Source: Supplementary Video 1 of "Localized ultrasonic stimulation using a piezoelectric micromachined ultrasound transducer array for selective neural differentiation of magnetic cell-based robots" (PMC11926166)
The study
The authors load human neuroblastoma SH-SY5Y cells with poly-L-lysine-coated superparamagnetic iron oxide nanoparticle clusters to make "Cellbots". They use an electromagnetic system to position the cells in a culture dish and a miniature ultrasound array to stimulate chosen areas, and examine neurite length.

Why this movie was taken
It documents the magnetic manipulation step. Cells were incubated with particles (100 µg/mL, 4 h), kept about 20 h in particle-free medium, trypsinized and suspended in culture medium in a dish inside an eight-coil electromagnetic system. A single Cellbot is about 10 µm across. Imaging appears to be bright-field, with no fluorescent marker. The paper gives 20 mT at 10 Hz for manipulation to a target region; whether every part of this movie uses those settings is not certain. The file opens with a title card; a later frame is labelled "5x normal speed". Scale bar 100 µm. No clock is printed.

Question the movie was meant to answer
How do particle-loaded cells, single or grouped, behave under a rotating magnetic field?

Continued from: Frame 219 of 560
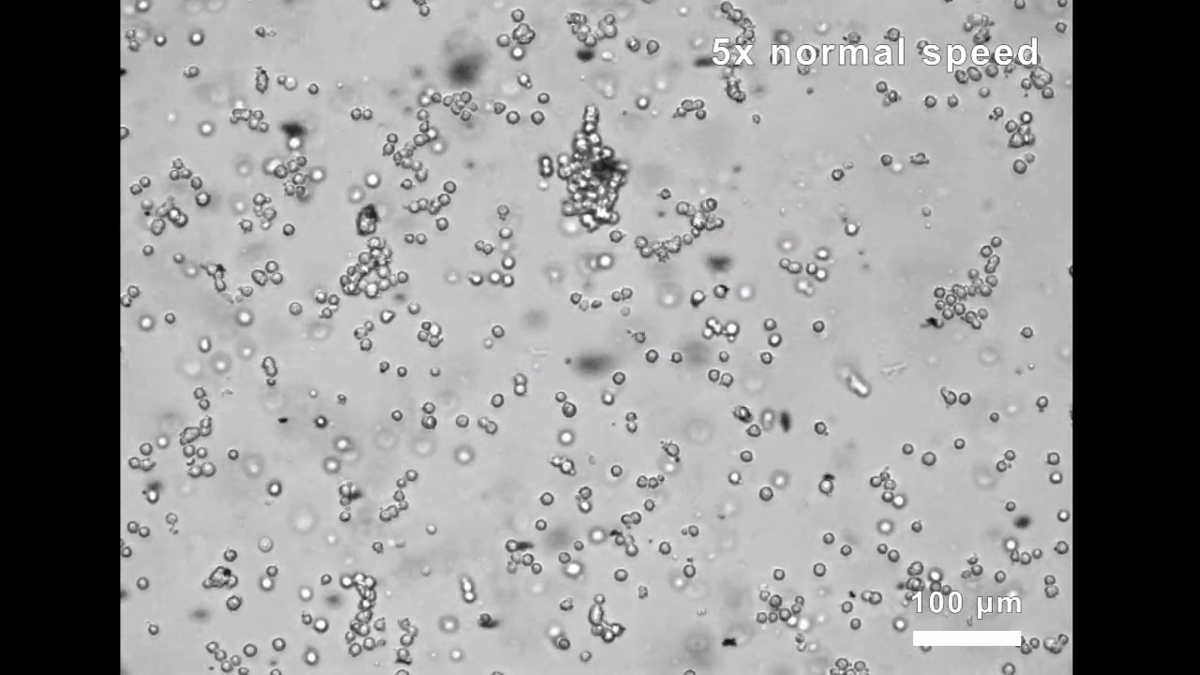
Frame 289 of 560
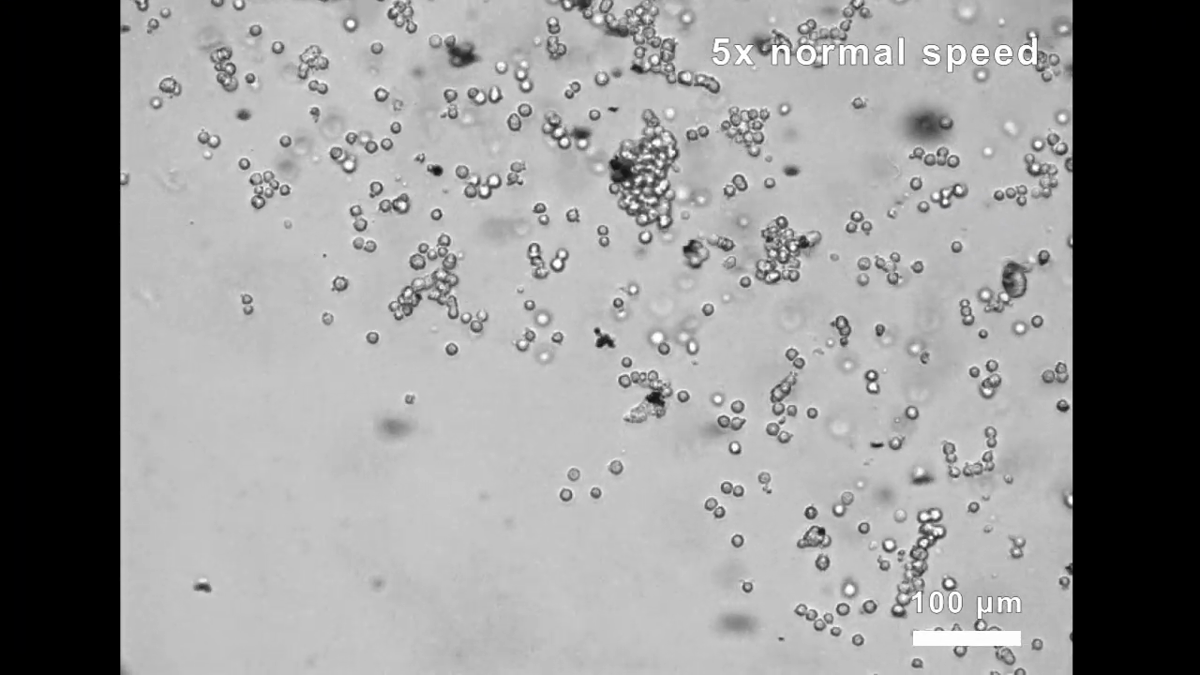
The big clump keeps rolling in the same direction, gaining roughly 470 µm on the unclumped cells, so the slowing I suspected did not last. Its pace is uneven, and the final stretch is the fastest. The iron is seen on the trailing side, then on the leading side, consistent with continued tumbling, while a narrow tip of cells stays attached.

A smaller iron-bearing body touching a loose group ahead shows towing and its failure. Both first advance together by about 110 µm; then the body pulls away and travels about as far again, while the group nearly stops. Iron in the body therefore probably drove the group through a few contacts that gave way under load. The big clump passes both without collecting either.

Another iron aggregate, beside a granular patch and some cells, barely moves relative to the floor-level cells, probably because it is stuck there. A nearly cell-free area comes into view as the field shifts; no cells are seen being cleared from it, so this probably reflects uneven settling.

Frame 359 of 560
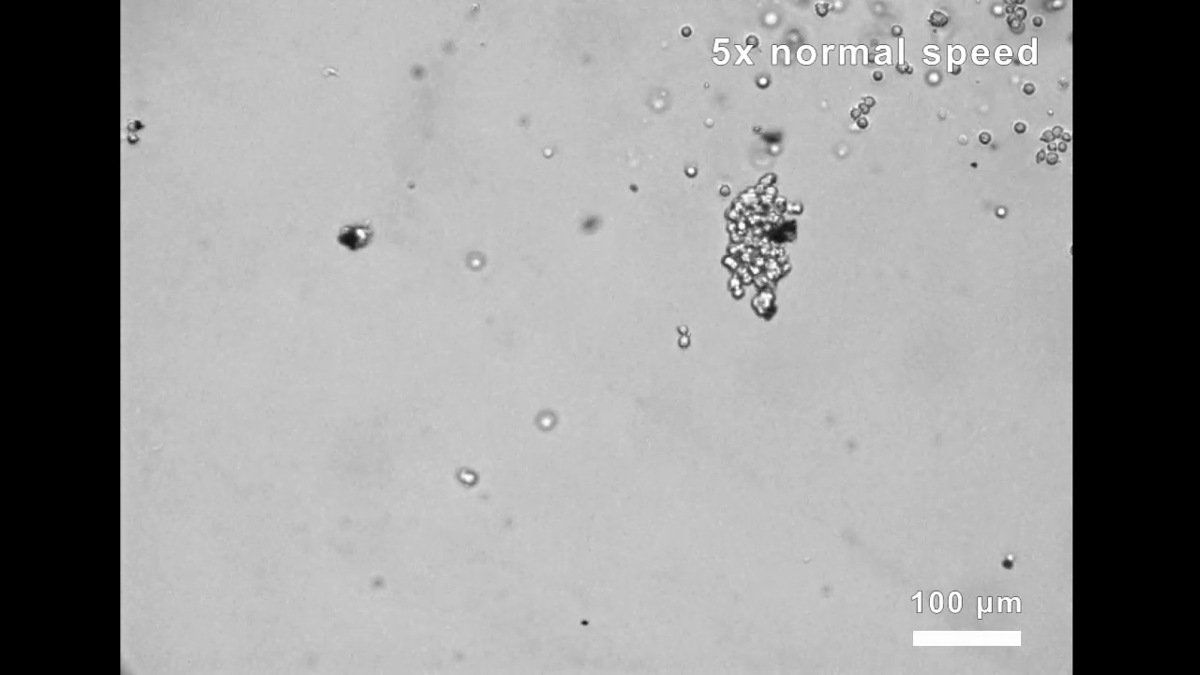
The big clump gains a new part as it keeps rolling out of the crowded cells into the nearly cell-free area, covering roughly 600 µm relative to floor-level cells. The small iron-bearing body it had just passed closes on its trailing side and touches the clump's main iron mass around frame 302. It disappears beneath the turning clump and emerges at one end by about 307 as a dark-tipped lobe. Because contact came at the iron, magnetic attraction probably helped the capture; flow behind the clump and cell adhesion could also contribute. A loose cell group, by contrast, is overtaken and left behind.

The clump's iron still alternates between leading and trailing sides, so magnetic torque is probably still tumbling the whole body. It is fastest while still among the cells, then slows to about half that pace in sparser surroundings before partly recovering. Collisions with neighbours are therefore unlikely to be its main brake; floor friction, its changing shape or the applied field could matter more. Its path also veers sideways, possibly because the field axis changed or its uneven body steers it.

A blurred iron body beside the clump keeps pace at another depth. Any cells on it cannot be judged at this focus, so it fits iron as the driver without proving it.

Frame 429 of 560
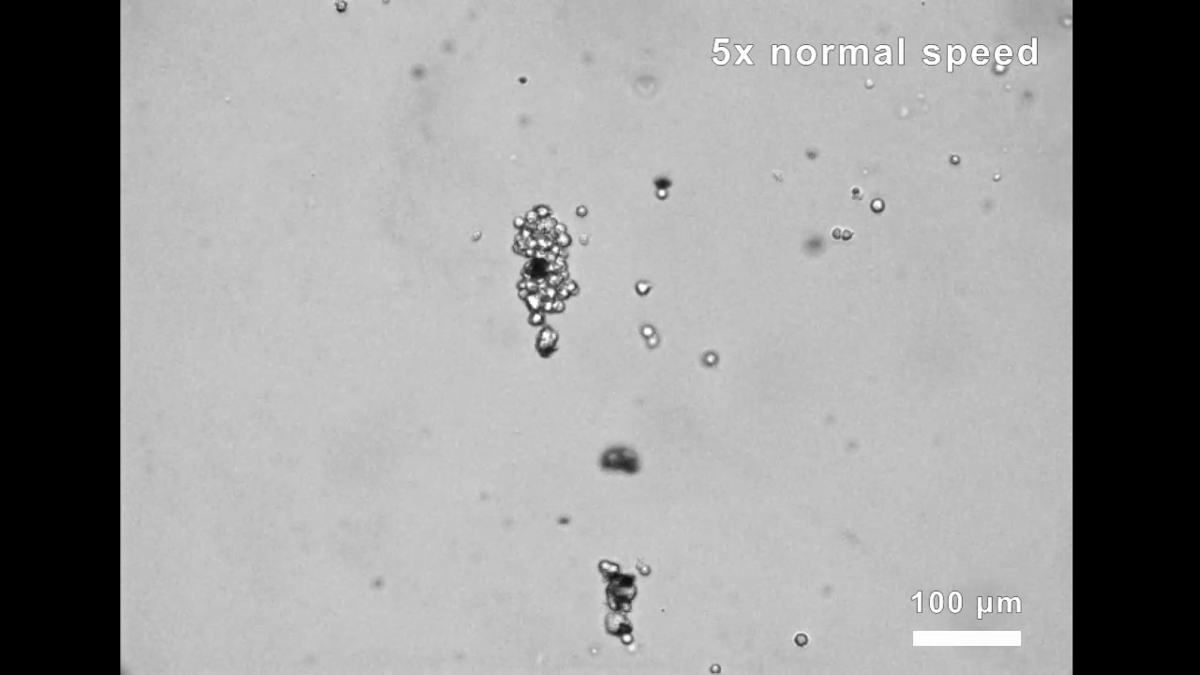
The big clump keeps rolling through the sparse area, gaining roughly 600 µm on floor-level cells, about as much as over the last interval, with its fastest stretch at the end. It stays elongated across its path while its iron keeps switching between leading side, middle and trailing side. It is therefore probably turning about its long axis like a roller. The captured lobe stays at one end, but its neck thins to about one cell wide and at moments a gap shows. A few adhesions may hold it, yet the lobe carries its own iron, so magnetic attraction or its own rolling could also keep it in place.

The same field does not move every iron-bearing body alike. A cell clump entering beside it travels in roughly the same direction, only more slowly. A compact iron-rich body instead moves mainly across that path, toward the second clump, while going out of focus. Dipole attraction, fluid flow or weaker floor contact could explain this.

The iron body beside the big clump comes into better focus and carries a round cell; the two travel together, then fall behind the clump.

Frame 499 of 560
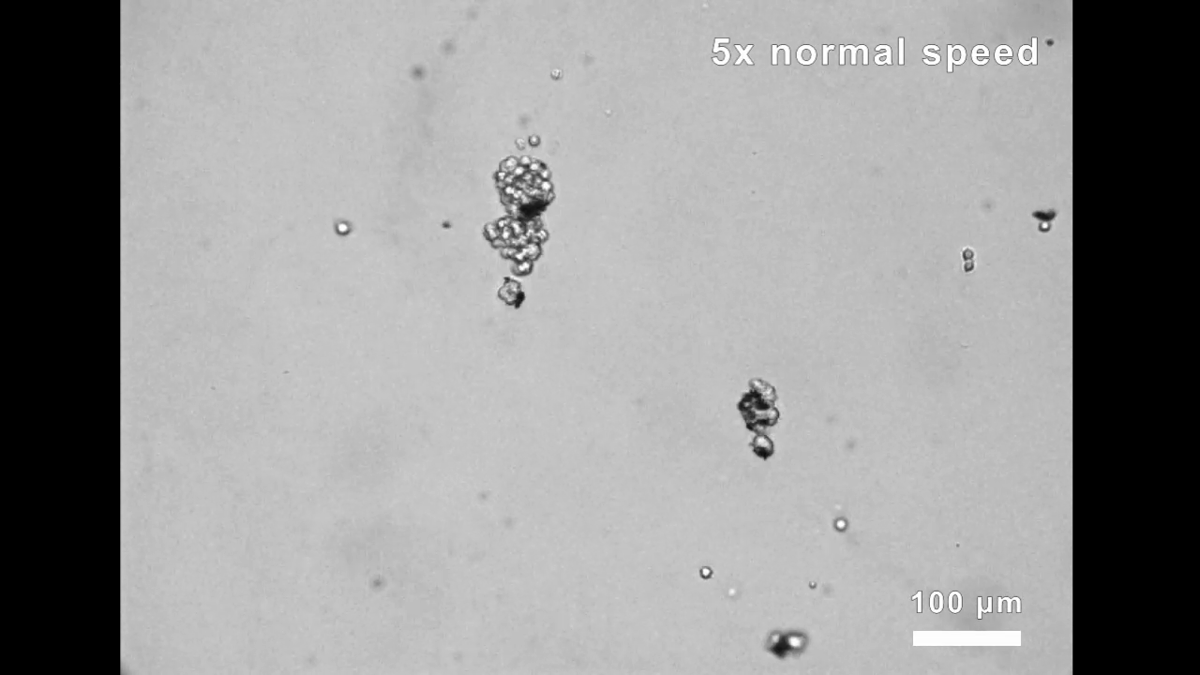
The big clump keeps rolling, gaining roughly 500 µm on floor-level cells, while its dark-tipped lobe follows through a connection that comes and goes. A narrow gap between lobe and main body is visible around frame 490, closes within a few frames and is open again at 499, yet the lobe keeps pace. Because the lobe has its own iron, it may roll under its own torque or be drawn back magnetically, with brief cell contacts helping. The main iron still alternates between trailing and leading sides, and a waist beside it suggests flexible contacts within the core.

A single round cell ahead of the clump now travels at least as fast as the clump, with no visible iron beside it. Internalized particles may propel it, although flow pushed ahead of the clump could contribute. Flow has some support here: a cell pair beside the clump advances at first, then nearly stops once the clump is about 200 µm away.

The compact iron-rich body comes into focus and shows attached bright, rounded cells. It passes the second clump without joining it, and they diverge to opposite sides of the path, weakening my attraction idea for these two. Body shape, local flow or floor contact may steer them differently under the same field.

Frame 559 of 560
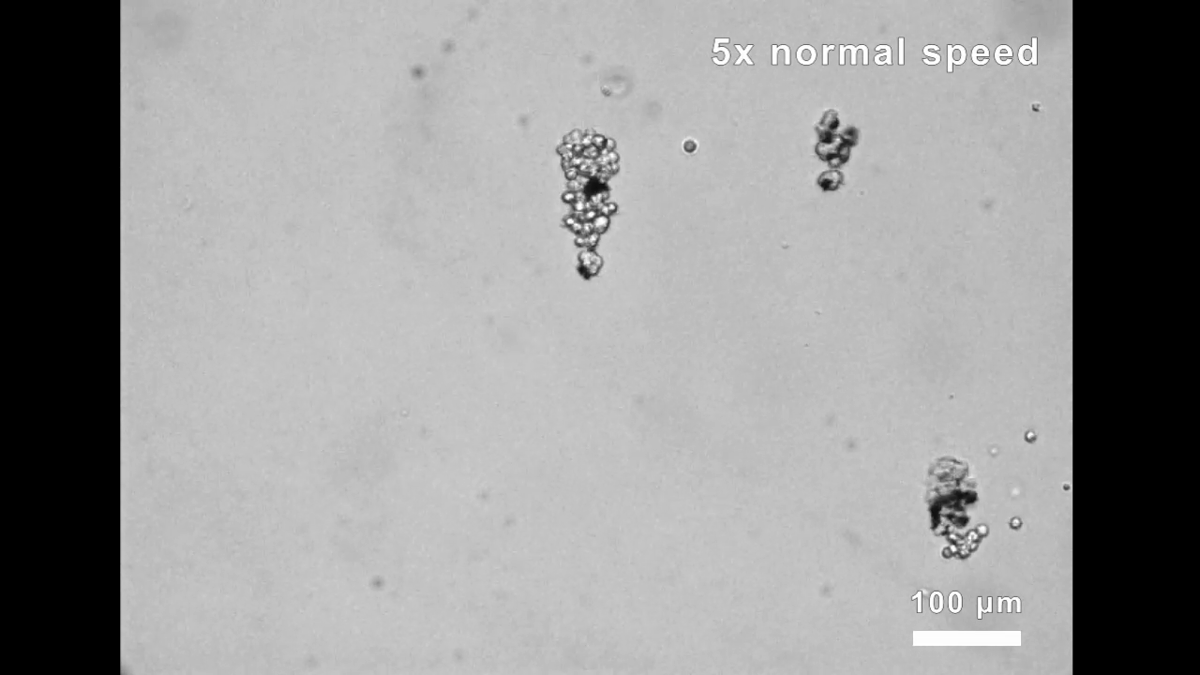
The big clump finishes the movie still rolling, gaining roughly 400 µm on a floor-level cell but slowing near the end. Its lobe travels the whole way at the same end, with its dark tip switching sides. The gap beside the lobe repeatedly opens and closes, and at the last frame the lobe touches the main body again. Such repeated return suggests magnetic attraction or matched rolling as well as cell-cell contacts. The waist by the iron narrows and refills, so the core remains flexible but cohesive.

The single cell ahead no longer matches the clump; it goes out of focus, slows and is overtaken without capture. It may have lost the floor contact needed for rolling, or been carried by changing flow.

The second iron-bearing clump keeps pace on average but crosses over 200 µm sideways, and a single cell behind it shifts the same way, so local flow or body shape probably steers it. The compact iron-rich body leaves the view on the other side. Another iron-bearing clump enters behind and closes fast. Cells stay rounded, without visible neurites, consistent with externally driven motion.

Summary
SH-SY5Y cells, rounded and detached, act as passive cargo: a rotating field probably twists the iron oxide in or on them, and floor friction turns spin into rolling. Times are frame numbers, because no clock is printed. At frame 77 the population held singles, rows, clumps and dark bodies that are probably aggregated iron. It stayed still until after the 20 mT, 10 Hz label; by 119 the largest clump had tumbled about 270 µm along the arrow and swept up a cell row. From 119 to 163 it gathered iron, folded and opened, but lost a group held by a thin bridge. Rolling continued after the arrow vanished (171). Around 302–307 it captured a small iron-bearing body, which became a dark-tipped lobe at one end. By 359 the clump had left the crowd for a nearly cell-free area, elongated across its path like a roller. The gap beside the lobe opened and closed repeatedly, and the lobe touched the main body again at 559. Most single cells were never comparably propelled, and in-focus cells showed no visible neurites.

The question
The movie answers partly. For groups the answer is fairly clear: iron-bearing clumps tumble and travel along the arrow, as the big clump does from 119 to 163. It keeps roughly that direction to 559, with some sideways veering (289–359). Stillness before the label gives a baseline. Free iron rods lengthen and shorten repeatedly (94–119), consistent with rotation in a vertical plane. Speeds differ widely, so visible iron does not predict motion, and some bodies wander sideways (359–559). For single cells the response is weak but present: after onset most cells that could be followed shift less than about 5 µm, roughly a fifth advance 10–35 µm along the arrow, and almost none go backward (94–119). Later a pair (163–171) and one round cell (499) advance further, perhaps helped by flow. Internal load, true rotation rate and field settings after the label disappears cannot be read, because bodies turn too fast for the frame interval, and no particle-free cells are shown.

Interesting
First, what decides which cells are carried may be both adhesion and magnetism. Thin bridges and new contacts between cells fail (149–163, 289), while the many-celled core holds. The lobe, however, joined by touching the clump's iron and stayed despite visible gaps (302–559), so magnetic attraction or matched rolling probably helps. I am confident of the pattern but not the cause; calcium removal, cadherin blocking or DNase would test cell adhesion, and switching the field off would test the magnetic part.

Second, single cells respond unevenly. Uptake may vary, some cells may already be re-attaching to the floor, or flow may reach some more than others. I am moderately sure of the difference. Tracking individuals, then staining their iron with Prussian blue, on adhesive and non-adhesive floors, alongside particle-free cells, would separate these.

Third, visible iron on moving clumps suggests that extracellular aggregates supply much of the torque. This is likely but unproven, since bright-field cannot show internal load. It matters because outside iron might be shed or alter later differentiation. Electron microscopy, and repeating the run after removing free aggregates, would test it.

